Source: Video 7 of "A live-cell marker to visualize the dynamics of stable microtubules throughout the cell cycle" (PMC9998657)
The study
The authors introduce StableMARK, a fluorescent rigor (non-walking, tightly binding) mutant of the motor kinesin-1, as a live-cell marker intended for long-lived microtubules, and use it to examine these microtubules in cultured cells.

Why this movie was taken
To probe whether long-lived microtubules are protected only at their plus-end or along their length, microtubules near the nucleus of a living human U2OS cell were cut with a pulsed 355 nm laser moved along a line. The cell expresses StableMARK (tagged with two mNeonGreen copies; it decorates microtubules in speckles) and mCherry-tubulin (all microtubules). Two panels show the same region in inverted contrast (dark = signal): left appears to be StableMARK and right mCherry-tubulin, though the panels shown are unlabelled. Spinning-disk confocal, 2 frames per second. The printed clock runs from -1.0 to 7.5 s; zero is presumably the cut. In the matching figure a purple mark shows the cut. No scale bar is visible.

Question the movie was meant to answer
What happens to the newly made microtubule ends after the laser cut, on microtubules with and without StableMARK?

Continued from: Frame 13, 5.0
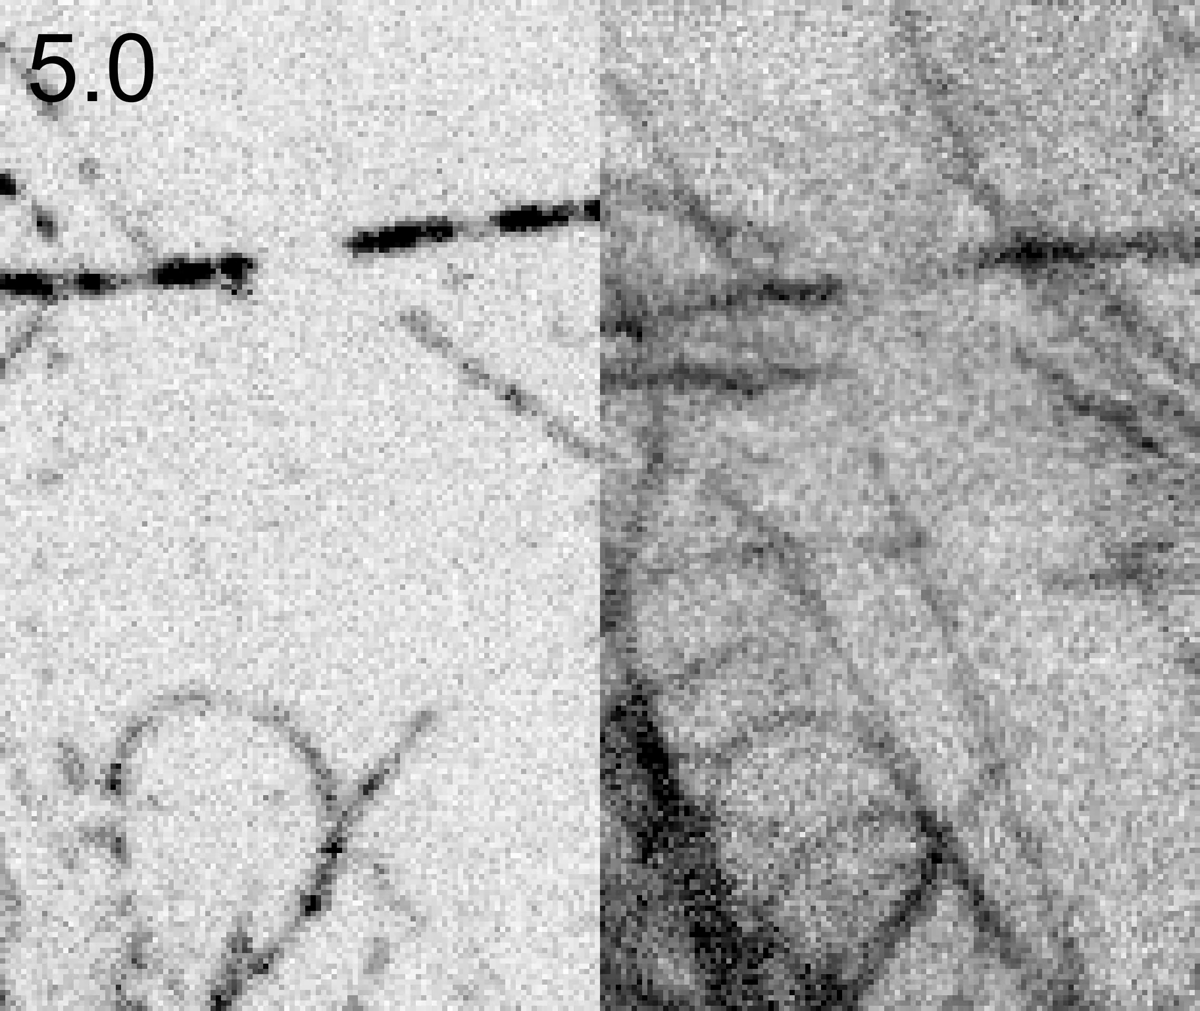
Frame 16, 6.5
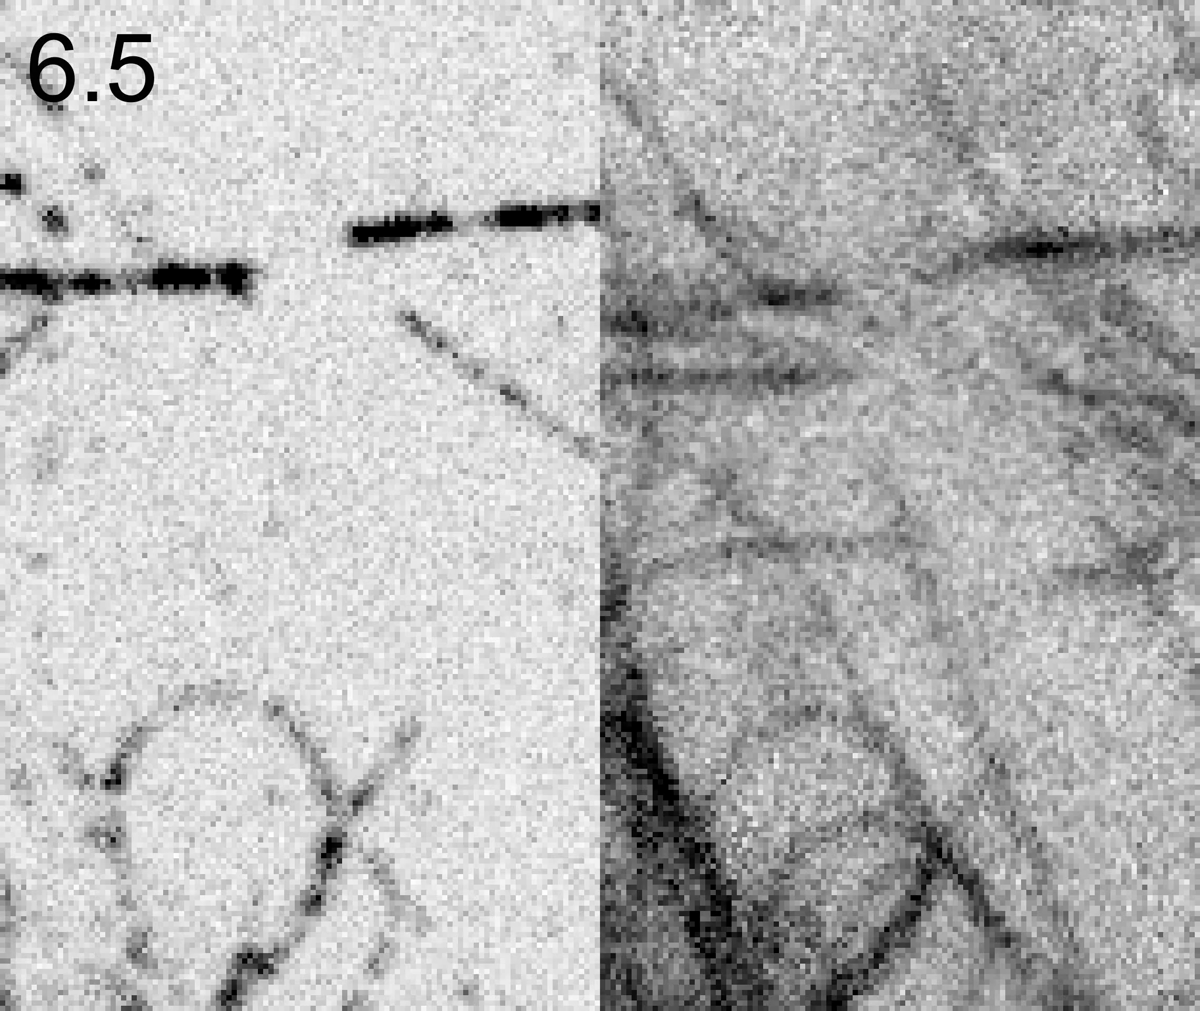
The StableMARK-decorated shafts still resist depolymerisation at 6.5 s. Both fragments of the heavily marked track keep their length and the gap hardly changes. The tips drift farther out of line while the speckles move with the lattice, again fitting flexible shafts that shift rather than lose tubulin. The sparsely speckled stub crossing the curved microtubule draws back slightly from the corridor, but its brightest speckle moves back with the tip, so this shaft slides as a unit instead of shrinking. The spur now sits closer to the main tip, as a neighbouring stub would if the two swung together.

Unmarked lattice completes its loss. The thin microtubule lower down shortens to a short remnant by 6.0 s and is gone by 6.5 s, after a loss of several micrometres since the cut. The slanting one beneath the neighbouring track has also disappeared entirely. Not every poorly marked end collapses, however: the neighbouring track's near stump survives, its outer mCherry-tubulin clearly visible, and another thin filament below it still reaches the corridor. Such differences could reflect polarity, with minus-ends surviving, or protection by other proteins.

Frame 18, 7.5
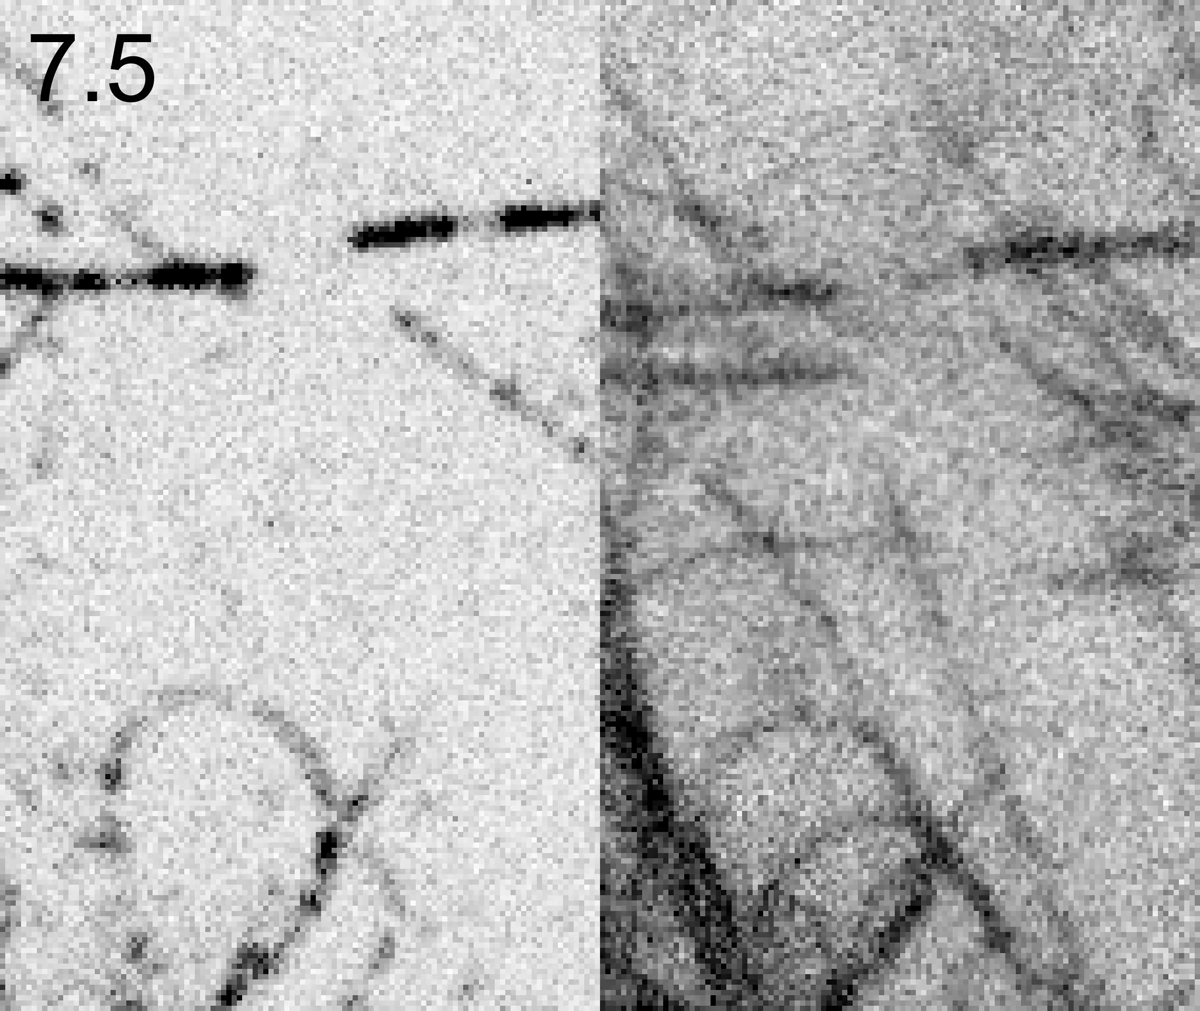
StableMARK-decorated microtubules end the movie with their cut lattice largely intact. Both fragments of the heavily marked track keep their ends and speckle pattern at 7.5 s. If this is a single microtubule, one of its two new ends must be a plus-end, so an uncapped plus-end has survived even though its polarity is unknown. That supports protection along the shaft rather than only at the original tip, although rigor kinesin itself may contribute. A very faint mCherry-tubulin line now seems to reach about 0.3 µm past one StableMARK end. It could be new, undecorated lattice, but it is close to noise. The speckled stub crossing the curved microtubule remains, fainter at its tip.

The thin microtubules that shortened after the cut do not return. Those still traceable toward the corridor lie elsewhere and have been visible for most of the movie, so their presence does not argue against depolymerisation. The neighbouring track's near stump also persists. Here, resistance of heavily marked lattice is clear, and several unmarked microtubules have been lost by progressive shortening, but some poorly marked ends survive.

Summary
This U2OS cell contains a few StableMARK-decorated microtubules within a denser mCherry-tubulin mesh. A GDP-tubulin lattice normally relies on its end cap, so cutting tests whether the shaft resists disassembly without its original tip. The network is intact from -1.0 to -0.5 s. At 0.0 s, the laser opens a corridor that interrupts the heavily marked track, its poorly marked neighbour, at least one sparsely speckled microtubule and many thin ones; some bleaching accompanies the cut. Both heavily marked fragments keep their ends through 7.5 s. They slide or tilt slightly and lose alignment by 5.0 s, as severed elastic shafts would. Thin unmarked microtubules shrink instead. One that crossed the corridor shortens from 0.5 s and is gone by 6.5 s, a second above the heavily marked track draws back mainly between 1.0 and 2.5 s, and a third, slanting beneath the neighbour, recedes from 2.5 s until it is lost by 6.0 s. Their ends retreat at roughly 0.6 to 0.9 µm/s (scaled from the optical width of a microtubule), and none returns.

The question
The movie largely answers this. Heavily marked ends are stable: neither fragment shrinks progressively (0.0, 2.5, 5.0, 7.5 s). If the track is one microtubule, one new end is a plus-end, which supports protection along the shaft. It could be a bundle, however, and rigor kinesin may itself stabilise it: in vitro, clamping GDP microtubules to a rigor-kinesin surface slowed plus-end shrinkage about 60-fold (PMC3921467). StableMARK-decorated microtubules in U2OS cells also have an expanded lattice (PMC11471893), one possible basis for resistance. Without clear marker, several ends shrink by microns, while others survive. Sparse marker gives a mixed result: the cut microtubule crossing the curved one keeps its stub, which later slides as a unit, but its distal speckled stretch is lost by 1.5 s. Regrowth is not established; a faint tubulin line past one marked end at 6.0 to 7.5 s could be new lattice. Polarity is unknown, and 7.5 s is short.

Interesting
1. The poorly marked neighbour behaves differently on its two sides: one stump survives to 7.5 s, while the straight strand across the cut loses its signal by 2.5 to 3.0 s. A stable new minus-end facing a shrinking new plus-end would explain this, but so would bundling, focus or protection of one side by other proteins. The survival is clear, the loss is moderately supported and the cause is a guess. Test by tracking EB comets to assign polarity, then staining the same cell for acetylated or detyrosinated tubulin and MAPs.

2. A StableMARK gap on the heavily marked track stays in place relative to neighbouring segments from -1.0 to 7.5 s, while tubulin continues through it. The lattice may differ locally, or a MAP or bundled neighbour may block binding. I am confident of the persistence, but not of the cause. Test with lower expression, a second lattice marker and correlative electron tomography.

3. The cut ends move sideways independently, and one edges forward. Released elastic stress, motors or cytoplasmic flow could move them, implying that the shafts are only loosely held near the cut. StableMARK microtubules in another movie of this study also slide and bend without any visible cutting, so release by the laser need not be the driver. Test by comparing motion well before and after cutting, and by inhibiting dynein or kinesin or disrupting actin, with organelle tracers to measure flow.

